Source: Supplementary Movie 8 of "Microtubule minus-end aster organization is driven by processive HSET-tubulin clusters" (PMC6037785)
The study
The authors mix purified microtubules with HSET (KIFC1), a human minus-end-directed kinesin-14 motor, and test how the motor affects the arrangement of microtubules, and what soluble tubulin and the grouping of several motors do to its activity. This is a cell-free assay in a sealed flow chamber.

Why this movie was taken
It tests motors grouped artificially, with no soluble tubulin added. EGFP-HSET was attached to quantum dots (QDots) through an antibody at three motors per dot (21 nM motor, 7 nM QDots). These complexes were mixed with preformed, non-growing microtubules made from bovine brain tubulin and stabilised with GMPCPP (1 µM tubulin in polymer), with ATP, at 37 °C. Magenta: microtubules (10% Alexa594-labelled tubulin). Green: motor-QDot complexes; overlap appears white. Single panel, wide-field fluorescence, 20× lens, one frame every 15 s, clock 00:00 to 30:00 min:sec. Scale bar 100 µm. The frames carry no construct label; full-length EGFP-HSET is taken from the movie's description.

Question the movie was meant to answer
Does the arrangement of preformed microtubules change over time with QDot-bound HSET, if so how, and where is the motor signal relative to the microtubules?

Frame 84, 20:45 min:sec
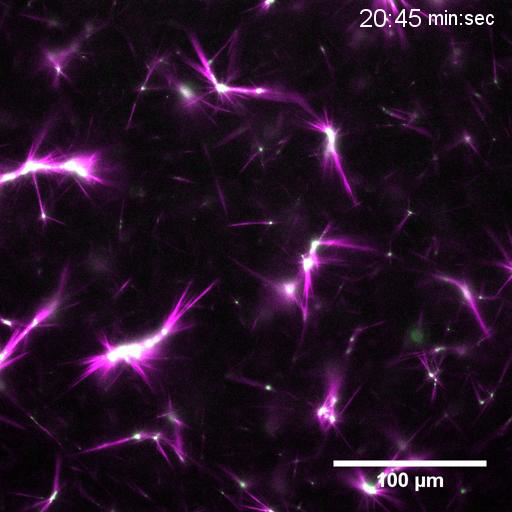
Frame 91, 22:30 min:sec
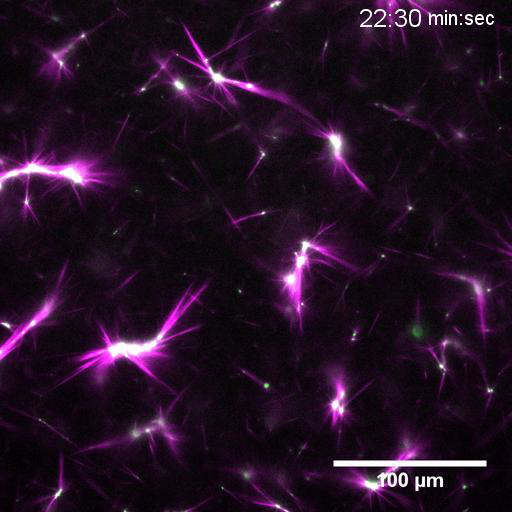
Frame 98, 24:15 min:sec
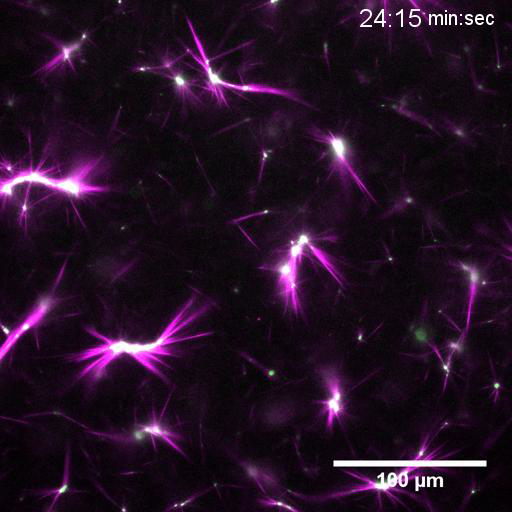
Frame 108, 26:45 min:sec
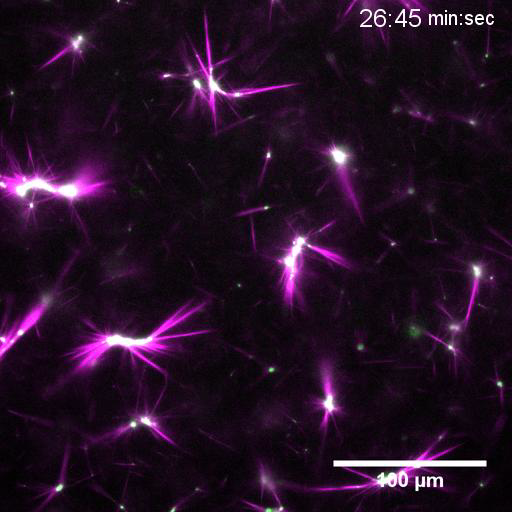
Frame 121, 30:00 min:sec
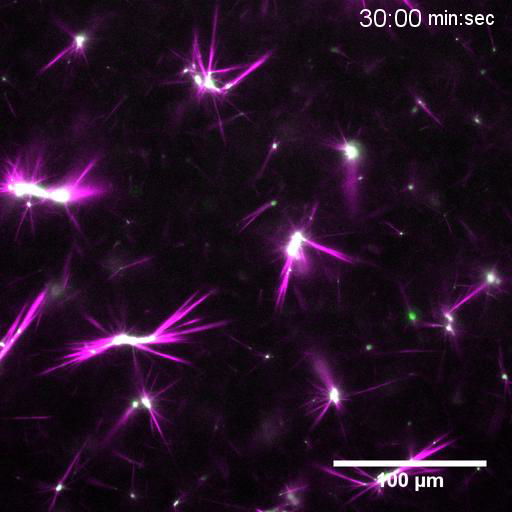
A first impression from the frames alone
Arms tens of micrometres long stay outside the core despite a minus-end-gathering motor. Seen: several central-core arms reach roughly 40 µm by my estimate and look motor-poor to their tips. Known: single GMPCPP-stabilised microtubules are usually much shorter, and stabilised microtubules can anneal end to end. If every filament's minus end were gathered, an arm could be no longer than one filament. Inference: either the polymer is unusually long (annealed before or during the run), or arms are staggered parallel bundles whose outer filaments were never hauled in because motors left them. These give different limits on aster size.

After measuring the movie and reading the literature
Aster arms outreach most of their loose microtubules
The microtubule stars made by clustered HSET motors keep motor-poor arms, the longest 40 to 48 micrometres, longer than nearly all loose filaments in the same field, so the arms are probably overlapping filaments or a selection of the longest ones, which this movie cannot fully separate.

Clustered HSET should carry filaments toward minus ends and gather those ends in a core. If gathering were complete, an arm could be no longer than a filament. The decisive tests, stock length without motor and sparse two-colour or polarity-marked filaments, are not in these movies.

The long arms are real. Of eight long-looking arms profiled in the last frame, three or four reach about 40 um or more and the rest about 25-35 um. Polar tracking of five arms agrees: half-height lengths run from 22 to 43 um, and three pass 42 um at a fixed threshold. The arms are motor-poor, with a faint uniform green signal that may be bleed-through.

Are filaments that long? Loose filaments have a median of about 9 um, and only 5 of 348 late detections reach 30 um. Artificial 40 um lines were found about as often as short ones in the last frame unless dim, but rarely in the crowded first frame. Long filaments may have been captured already. Single filaments on glass from the same recipe are about 16-20 um, and about 26-28 um by eye in Movie 4.

With all minus ends at the core, arm brightness should fall at least about tenfold between 13 and 30 um. In all eight profiles it falls less: in four it drops to about a third or a half, in four hardly at all. Four of five tracked arms agree; a fifth, short arm drops to 0.18. Saturation, neighbouring arms and choosing long arms all flatten this curve, so it favours staggered overlap only modestly over selection of the longest filaments.

One of eight arms is visibly composite: a motor focus with its own tail lies on the lower left and, unevenly, comes closer to the core (17.5 to 12.1 um). Focus change may contribute. The paper's Fig. 5f shows such docking clearly. For the other seven arms, stagger is inference.

The reader's extra step, motors leaving and stranding outer filaments, is not shown. Annealing is weakly disfavoured because the loose median does not change, though one tracked arm grew from 31.6 to 42.8 um, about 5 um of it core retreat. No sustained shortening of tracked arms was found.

The paper shows these asters; I found no arm or filament lengths in the passages read, and Supplementary Fig. 5b was read only as a legend. Similar long arms occur in Movie 6 with 20 uM tubulin, where growth could contribute. Asters much larger than their GMPCPP filaments, with tubulin wider than motor, are published for clustered motors including Ncd (PMC10014072). This is a new case of a known kind.

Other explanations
(1) Arms are selected very long filaments with minus ends at the core (about 40%). For: the same recipe, biotinylated, shows single filaments of about 16 and 20 um in Movie 7 and about 26-28 um by eye in Movie 4; a few free objects of 30-50 um exist; long filaments capture more motors; arms do not shorten. Against: >=30 um objects are 5 of 348 late detections and longer objects are usually brighter (L-I correlation 0.02-0.66, mostly 0.4-0.6), so some may be bundles. (2) Annealing during the run (about 10%). For: one tracked arm lengthened from 31.6 um (frame 96) to 42.8 um (frame 121), though the core end also moved back about 5 um (163 to 155 px). Against: free median unchanged at 9.2 um early and late, with a weak early measure. (3) Motors left and stranded the outer filaments: cannot tell; no departure was observed and the faint green on arms cannot be separated from bleed-through. (4) Scaling or blur as the whole cause: rejected, since the scale bar fits a 20x lens and arms are sharp-sided.

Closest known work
PMC10014072 (opened, passages read): light-clustered kinesin-1, Kif11 and Ncd (a kinesin-14) organise GMPCPP microtubules of median 1.6 um into asters whose disordered core alone is about 15 um in radius, with predominantly polar microtubules beyond; tubulin spreads wider than motors, most for Ncd. Same: stabilised filaments, clustered motors including a kinesin-14, aster much larger than a filament, motor-poor periphery. Left as new: only the HSET-QDot case and discrete arms rather than radial averages. PMC6198040 (opened, passages read): HSET with growing microtubules gives asters or nematic networks; no arm-to-filament comparison in the passages read. PMC9958361 (abstract only): simulated filament length sets aster versus nematic outcome. PMC4999061 (abstract only): taxol-stabilised microtubules anneal and change length distribution.

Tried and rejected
Free-filament lengths at two thresholds with injected-line control: early-frame lengths are weak. Automatic tracking of the secondary focus: frames 98-100 locked on another spot, so 101-121 only; its distance fell 17.5 to 12.1 um but unevenly (14.9 at frame 110, 16.3 at frame 113), and its peak brightened from about 75 to 185, so focus change or swing of the arm could contribute; inward transport is likely, not proven. Geodesic reach as a clean growth measure: rejected, it jumps when branches merge and the core edge retreats. Movie 4 lengths by code failed; eye estimate only. Movie 2 motorless panels: no filaments resolved.

